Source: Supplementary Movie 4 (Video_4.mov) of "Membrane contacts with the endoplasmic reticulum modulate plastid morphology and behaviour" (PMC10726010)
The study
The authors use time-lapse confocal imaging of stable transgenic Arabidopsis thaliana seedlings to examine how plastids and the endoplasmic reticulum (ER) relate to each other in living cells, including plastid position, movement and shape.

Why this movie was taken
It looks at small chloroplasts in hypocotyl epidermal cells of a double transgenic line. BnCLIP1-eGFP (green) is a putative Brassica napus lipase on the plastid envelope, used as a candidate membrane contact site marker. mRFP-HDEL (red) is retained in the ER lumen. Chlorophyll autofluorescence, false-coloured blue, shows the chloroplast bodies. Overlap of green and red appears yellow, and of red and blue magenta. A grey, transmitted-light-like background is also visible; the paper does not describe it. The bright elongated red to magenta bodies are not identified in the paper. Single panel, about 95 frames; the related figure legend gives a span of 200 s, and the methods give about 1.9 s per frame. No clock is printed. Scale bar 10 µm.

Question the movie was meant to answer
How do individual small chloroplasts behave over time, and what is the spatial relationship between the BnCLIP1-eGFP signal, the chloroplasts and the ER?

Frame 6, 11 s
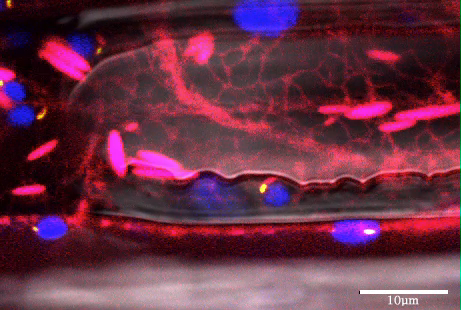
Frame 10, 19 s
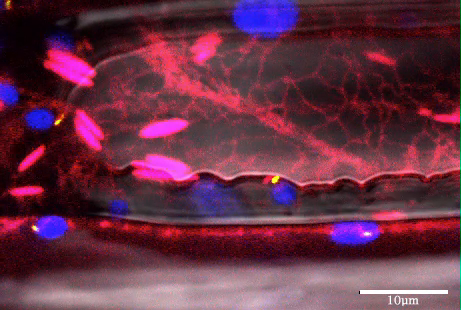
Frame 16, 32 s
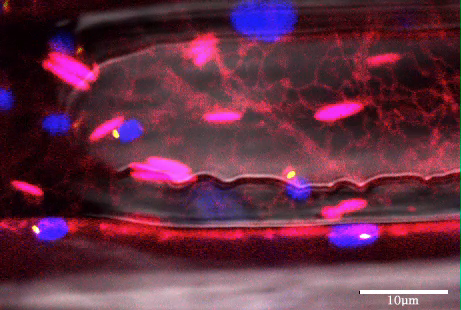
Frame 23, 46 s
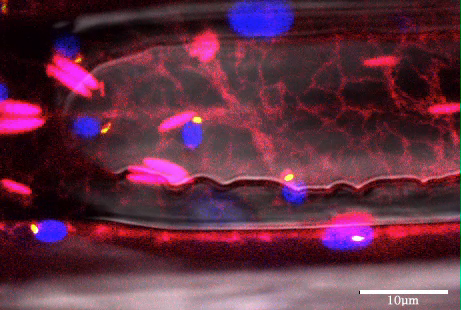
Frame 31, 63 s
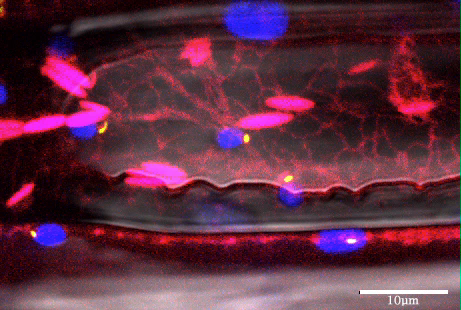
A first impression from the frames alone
One probable ER body bridges the BnCLIP1 sites of two chloroplasts, tip to tip. Seen: at 34-40 s the order along the cell is chloroplast, BnCLIP1 streak, HDEL rod, BnCLIP1 spot, chloroplast. One rod tip lies at the rear plastid's streak and the other at the front plastid's spot. By 44-46 s the rod's front tip is still at the front plastid's spot while the rear plastid lags. The notes describe the front trio but not that both rod ends coincide with BnCLIP1 sites. Inference: ER-body tips may dock at the BnCLIP1-marked site and briefly couple two plastids through ER. Chance alignment on one narrow transport track is the main alternative.

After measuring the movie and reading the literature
ER rod slides past two chloroplasts in traffic
In one event in one cell, a rod-shaped body filled with endoplasmic-reticulum marker lay between the marked spots of two small chloroplasts for about ten seconds, mostly side-on, then slid past the front one and left the rear one behind, which looks more like shared traffic than a tip-to-tip tether.

The tests that could show membrane contact (z-stacks, an ER-body marker, raw channels) cannot be run on this movie, and the movement tests went against a two-plastid bridge. What follows rests on one event in one cell.

Small chloroplasts in these hypocotyl cells carry a BnCLIP1 patch, a candidate site of contact with the ER. The first reader saw one ER-rich rod lying end to end between two such patches, and suggested tip docking that couples the plastids.

The line-up is real. From 34 to 42 s the order is rear chloroplast, streak, rod, front spot, front chloroplast. Rod and front spot abut at image resolution in frames 16-25, and the streak lies 0.1-0.6 µm from the rod in frames 17-21. Stage drift is small.

The tip-to-tip geometry mostly is not. In 4 of 5 frames the front spot lies beside the rod's flank and the streak beside its rear shoulder. Only frame 21 is nearly end to end, with the rear gap already opening.

Movement argues against coupling. All three pause in frames 18-20. Then the rod travels about 9 µm, the front chloroplast about 5 µm, and the rear one stays. The spot runs along the rod from front tip to rear tip, and the rod leaves. A rod tip was at the spot in 2 of 57 close frames, and a rod cluster lay for about 50 s at the unmarked pole.

One detail suggested drag: in frames 21-23 rod and spot stepped together while the plastid's centre lagged, and the marked pole swung forward. It did not repeat. In the other single-rod encounter rod and spot ended moving in opposite directions; the large swing occurred in 1 of 4 passages. The pole also rotated in frames 11-14 without close rod-spot contact. For the other side, the line-up outlasts all 65 time-shifted placements, and rod and plastid lingered together again in frames 77-81. Co-streaming would produce both.

Figure 3D, panel 2, prints this moment without comment on the rod in the text I read. The same laboratory judged short organelle clusters around small hypocotyl chloroplasts coincidental. HDEL-labelled rods fit ER bodies.

Verdict: a partly misdescribed passing encounter. Shared traffic is the best explanation (about 0.85), brief drag on one plastid is possible (about 0.10), and a two-plastid bridge is unlikely (about 0.03). The driving mechanism is inferred, not shown.

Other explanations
(1) Transient drag or attachment between the rod and b's BnCLIP1 pole: about 0.10, lowered after a check. FOR: steps of 2.05 and 3.52 µm (rod) against 2.05 and 3.30 µm (spot) in frames 21-23, with the chloroplast centre lagging in the second (1.36 µm), and a pole swing from 180 to 30 degrees in frames 20-25. AGAINST: matched steps in 1 of 2 single-rod encounters; large pole swing in 1 of 4 passages (the others change by under 30 degrees). The pole also swung about 86 degrees in frames 11-14 with rods 0.4-1.9 µm from the spot, so rotation does not need that contact.

(2) Tip docking coupling two plastids: about 0.03. FOR: the shared pause. AGAINST: 4 of 5 frames are flank or shoulder contacts; a does not follow when rod and b leave.

(3) Objects at different depths: not testable here, compatible with the main explanation. One optical plane, 1 AU, NA 0.8-0.9, no z-stack.

(4) Bleed-through or display clipping: the raw channels are not available, so yellow and magenta overlap is not used as evidence. It would not create the order or the displacements.

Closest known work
PMC10726010 (source, opened): nearest. Same event, printed in Figure 3D. Reports BnCLIP1-ER association, not the rod encounter.

PMC8990311 (opened in part): nearest earlier paper. Hypocotyl cells, about 2 s frames; peroxisomes and mitochondria cluster around small moving chloroplasts, 83 of 100 clusters under 10 s, called coincidental. It concerns no ER rods in the part read.

PMC3947992 (ER body review, opened in part): HDEL-labelled rods about 10 x 1 µm, continuous with the ER. Supports the rods' likely identity; no chloroplast contact in the part read.

PMC11255254, PMC10279885, PMC6959254: abstracts only (ER-chloroplast contact proteins; ER-body formation and defence).

Left as new: a described close passage of one ER-body-like rod along one plastid's BnCLIP1 pole. Five searches found no report of ER-body tips docking at plastid contact sites, which is a limited search.

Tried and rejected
- Not possible here: z-depth, ER-body marker, raw single channels, electron microscopy. Without these, membrane contact is untested.
- Tip-to-tip docking: fails in frames 17-20, nearly met in frame 21.
- Two-plastid coupling: against, by displacement.
- Drag as a repeatable effect: matched steps in 1 of 2 encounters, pole swing in 1 of 4.
- Drift, focus, repeated frames: not responsible.
- Time-shift null: passed, but cannot tell tethering from co-streaming; neighbouring shifts are correlated.
- Pole control, frames 11-28, rod within 0.3 µm: spot pole 11 of 18, opposite pole 0 of 18, side points 7 of 36. One encounter with autocorrelated frames; frames 49-73 go the other way.
- The first tracker lost the rear streak; replaced by checks. Plastid a's track after frame 33 was patchy and not used.

